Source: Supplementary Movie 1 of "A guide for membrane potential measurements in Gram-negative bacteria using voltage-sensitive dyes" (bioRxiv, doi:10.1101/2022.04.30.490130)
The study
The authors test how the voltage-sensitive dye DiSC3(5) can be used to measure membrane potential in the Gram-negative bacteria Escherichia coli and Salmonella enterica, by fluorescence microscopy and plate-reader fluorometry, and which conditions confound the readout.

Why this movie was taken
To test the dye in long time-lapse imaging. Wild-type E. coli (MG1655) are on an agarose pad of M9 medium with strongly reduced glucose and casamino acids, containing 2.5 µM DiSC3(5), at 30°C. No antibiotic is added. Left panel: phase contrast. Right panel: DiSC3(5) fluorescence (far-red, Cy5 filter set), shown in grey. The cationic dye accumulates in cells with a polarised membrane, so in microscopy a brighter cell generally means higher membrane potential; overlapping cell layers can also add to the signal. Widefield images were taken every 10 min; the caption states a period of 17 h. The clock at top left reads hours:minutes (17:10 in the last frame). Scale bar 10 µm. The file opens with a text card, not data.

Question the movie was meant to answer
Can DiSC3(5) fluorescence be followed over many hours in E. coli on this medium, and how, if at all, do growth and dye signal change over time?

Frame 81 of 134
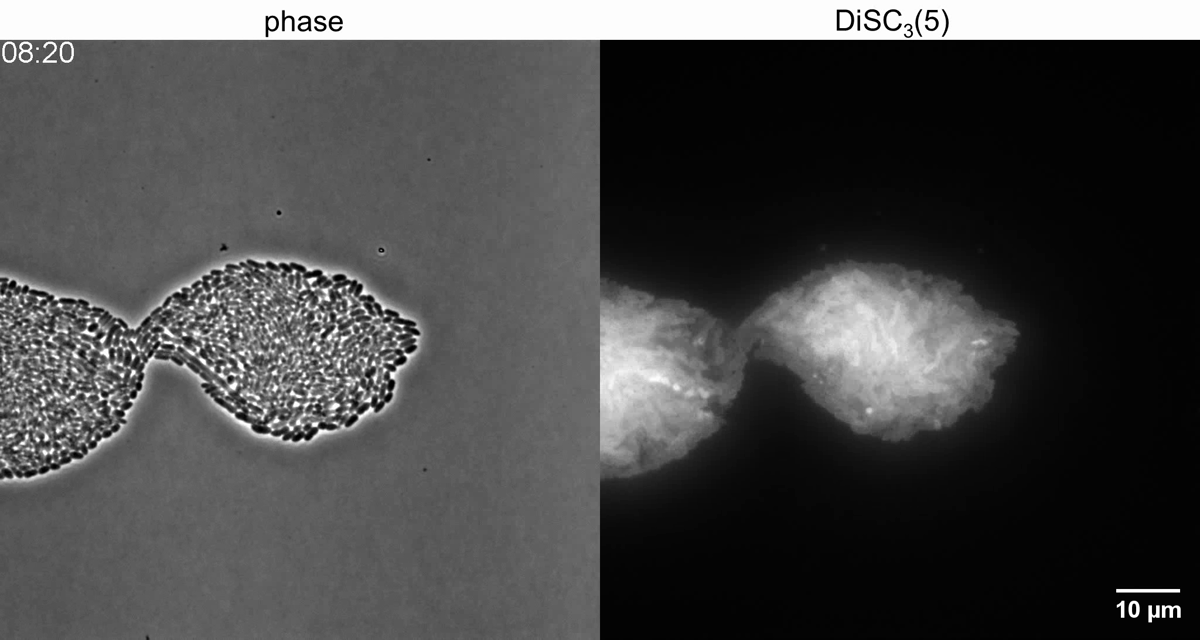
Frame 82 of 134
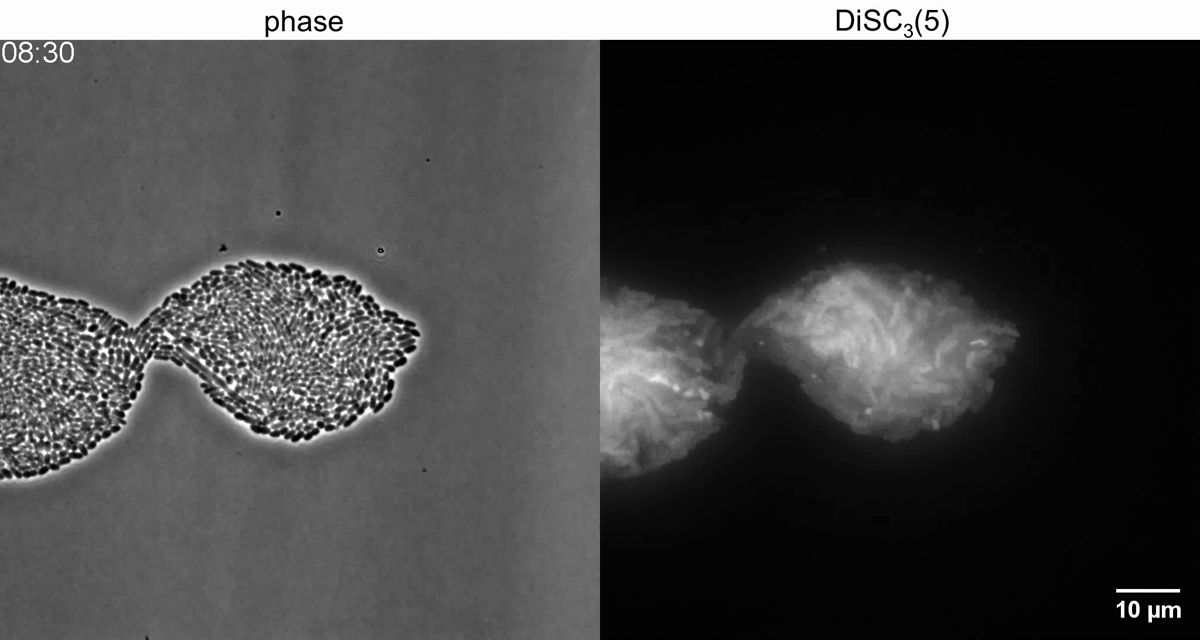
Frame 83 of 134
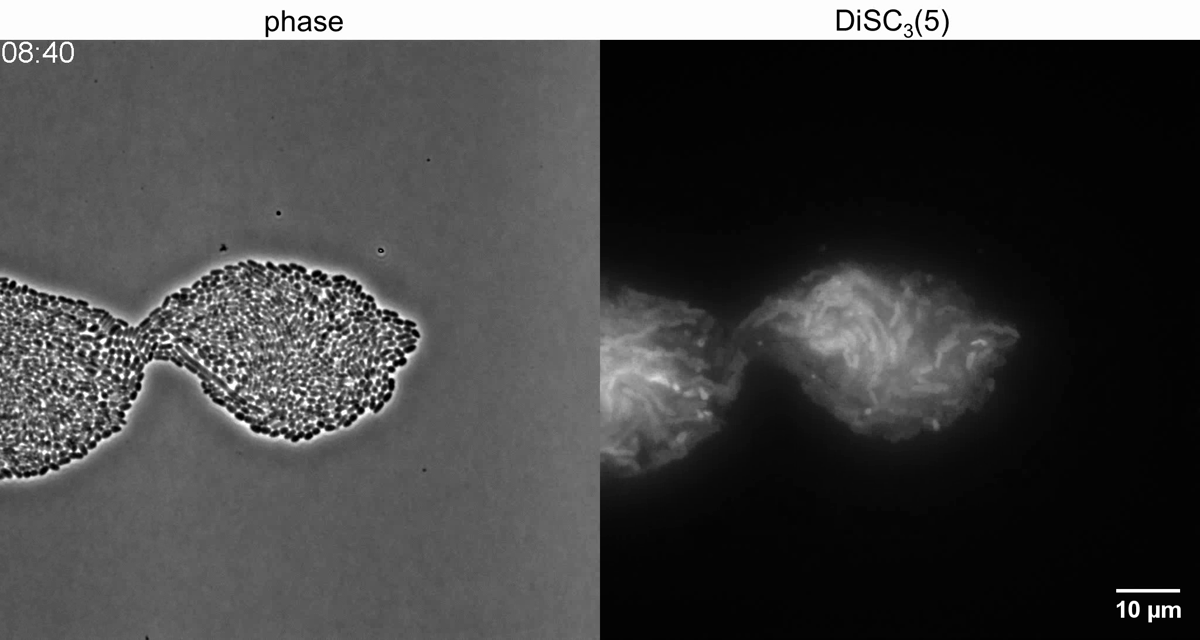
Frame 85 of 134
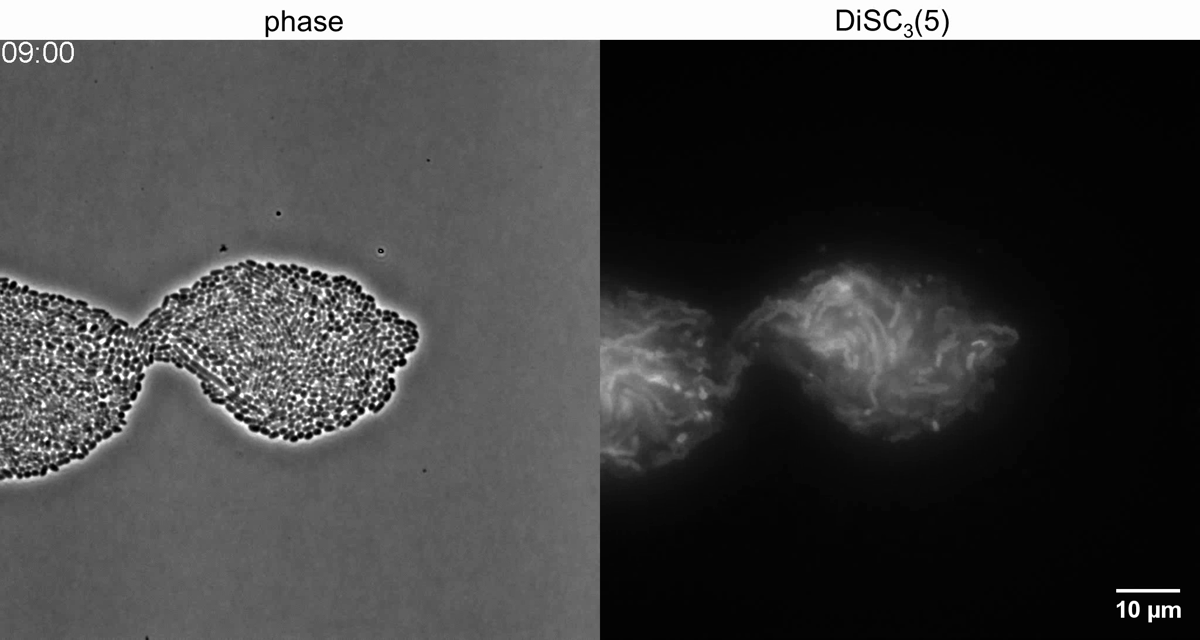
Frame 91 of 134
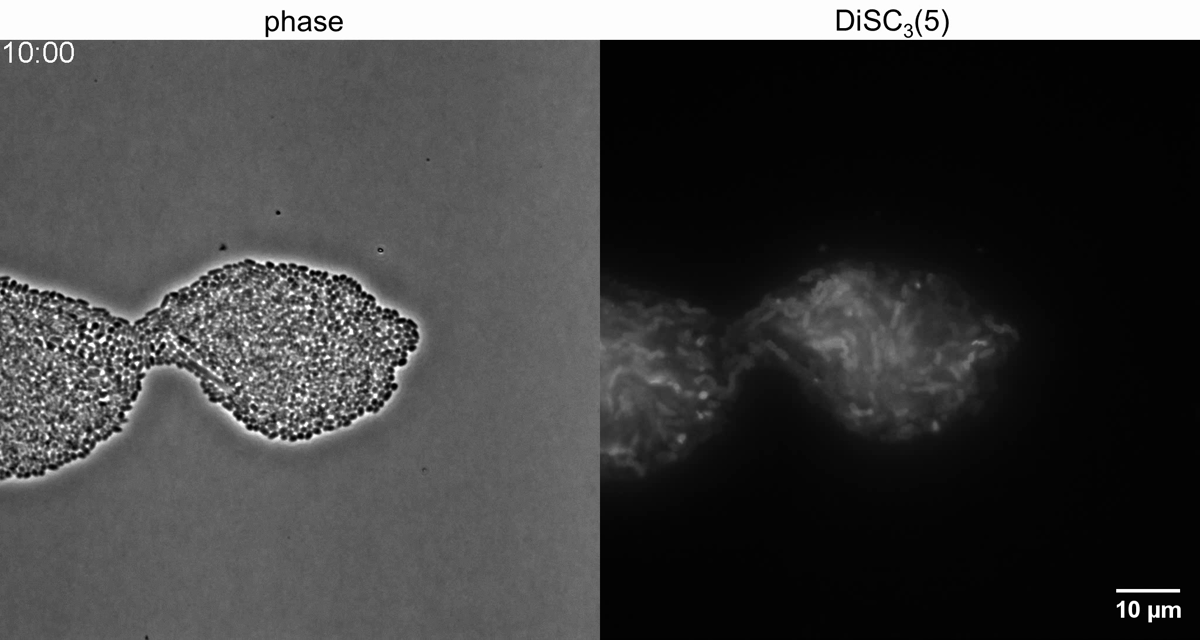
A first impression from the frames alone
Winding rows of rods keep dye longer than adjacent rows, suggesting kin-correlated timing of dye loss. Seen: as the diffuse signal falls, long curved ribbons stay brighter than their neighbours, including a row in the largely single-layered bridge. Most vanish in the second drop. Established: daughters of end-to-end growing rods often stay in rows, so rows can be families. Inference: energy state, envelope permeability or pump content may be inherited over several divisions and set when each family loses dye. Overlap of layers or undivided filaments could produce some ribbons in the interior.

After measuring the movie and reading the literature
Starving bacteria lose voltage dye in winding strings
When two touching E. coli colonies run out of food, the voltage dye fades unevenly, leaving winding bright strings of cells beside darker rows, but tracking did not show that the strings are families: recent sister cells were no more alike than other cells lying end to end.

The decisive kin comparison came out against the family reading. Sisters were more alike than end-to-end cells without a known shared ancestor in 0 of 11 comparisons, and less alike in 1. Cousins and deeper families were not tested, because tracks begin at frame 78. So the ribbons stand; their origin is open.

What is seen: as these two E. coli colonies exhaust their carbon, DiSC3(5) drains unevenly. Between 08:20 and 10:10, winding strings stay bright beside darker rows in both colonies, the bridge and the right tip. Drift is under a pixel after frame 81 and saturation is nearly gone by then. Among tracked rim cells, contrast between a cell and its neighbours rose from 0.092 to 0.153 (frames 80 to 83, n=397). A fixed second layer would keep the ratio constant, and brightness does not follow cell length or shape. Layers draining at different times remain possible in the interior.

A cell's relative brightness early in the drop lasts: r=0.54 from frame 83 to 91, against 0.15 from frame 80. 'Keeps dye longer' is not the whole story. A two-cell bridge segment lost half its dye by frame 86, then gained about a quarter while three tracked neighbours fell. Twenty-two of 477 rim cells rose over 10% between 86 and 90. Repolarisation, uptake of released dye and dequenching are all untested.

Kin evidence is mixed. Sisters separated by frame 80 differed by 0.079 at frame 83, against 0.140 for distance-matched non-kin (n=49, p=0.002), but not detectably by 91 (p=0.26). Kin were already more alike before the drop, and with a clear gap between cells the effect survives only at 83 (n=16). Under block bootstrap, sisters beat all non-kin in 4 of 11 comparisons. False splits inflate likeness. Numbers for row structure are also weak: end-to-end beat side-by-side pairs in 1 of 11 comparisons, and along-axis correlation was longer before the drop.

The paper reports only overall dye loss and layer brightening. Its Figure 3, last panel, shows the ribbons without comment. Uneven shutdown at stationary entry is known (PMC4822139), as are lineage-clustered stress responses (PMC3527273). New here are the string pattern, its memory and the few re-brightening cells, in one field without a replicate.

Deciding test: full lineages in a single-layer chamber, comparing cousins with aligned, equally distant non-kin.

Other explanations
1. Alignment, contact or local position rather than recent ancestry. For: end-to-end cells not known to be kin match sisters in 11 of 11 comparisons or do better. Against: those cells may be cousins, as tracks reach only to frame 78. 0.4; not excluded.
2. Extra cell layers. For: interior is multilayered in widefield, as the authors say. Against: a fixed layer would give constant ratio, yet contrast about doubles in rim cells, and strings occur where single cells are resolved. Layers losing dye at different times remain possible inside. 0.15 as main cause.
3. Undivided long cells. For: the bridge segment was probably one rod at 86 and two cells at 91 (by eye), and the long rod beside it is fairly bright. Against: in 482-567 rim cells brightness does not follow length, aspect ratio or area (|rho| at most 0.11); the tip row is separate cells. 0.1 as main cause.
4. Uptake of dye released by neighbours, or dequenching. Fits the rise beside falling neighbours in the bridge; the paper notes self-quenching. Could contribute to the 22 of 477 rises; does not explain which strings. 0.35 as contributor; untested.
5. Segmentation splitting one cell into false sisters. Median phase gap of kin pairs is -3 to 23 versus 51-69 for non-kin, so kin likeness is inflated, perhaps wholly after frame 83.
6. Drift, focus, bleaching, compression: would not darken adjacent rows differently; block compression may blur cell-scale values.

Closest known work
Nearest, opened by passages: PMC4822139, E. coli shut down metabolism unevenly on entering stationary phase, including in microcolonies on agarose. Same: asynchronous shutdown in a clone. Differs: inducible reporter, not a voltage dye; no lineage analysis in the passages read.
Also opened by passages: PMC3527273, lineage-clustered stress responses in E. coli microcolonies, lasting up to three generations, with membrane permeability as proposed feedback. Same: clustered state under stress. Differs: streptomycin and heat-shock reporter, with full lineages.
Abstracts only: PMC6122811 (theory of lineage inheritance); PMC12669030 (starvation alters porin permeability).
Left as new: the string-like pattern of dye loss, its roughly hour-long memory, and brief re-brightening of a few cells. Ten searches of titles and abstracts found no report of these.

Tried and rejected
Correlation along versus across the phase axis: at frame 86, 8 px, 0.29 vs 0.09, but frame 80 gave 0.50 vs 0.29 and at 83-84 they were nearly equal, so no drop-specific row signal. Ridge counting discriminated weakly. Panel-offset estimates disagreed (0,-4 at 78; 0,0 at 83; -1,4 at 90); overlays agree by eye. Automatic outlines over- and under-split in the interior, so kin tests used mainly the outer 30 px; including 60 px gave the same direction. Many tests were run without correction for multiplicity, and pairs share cells. Tracking before frame 78 was not attempted.

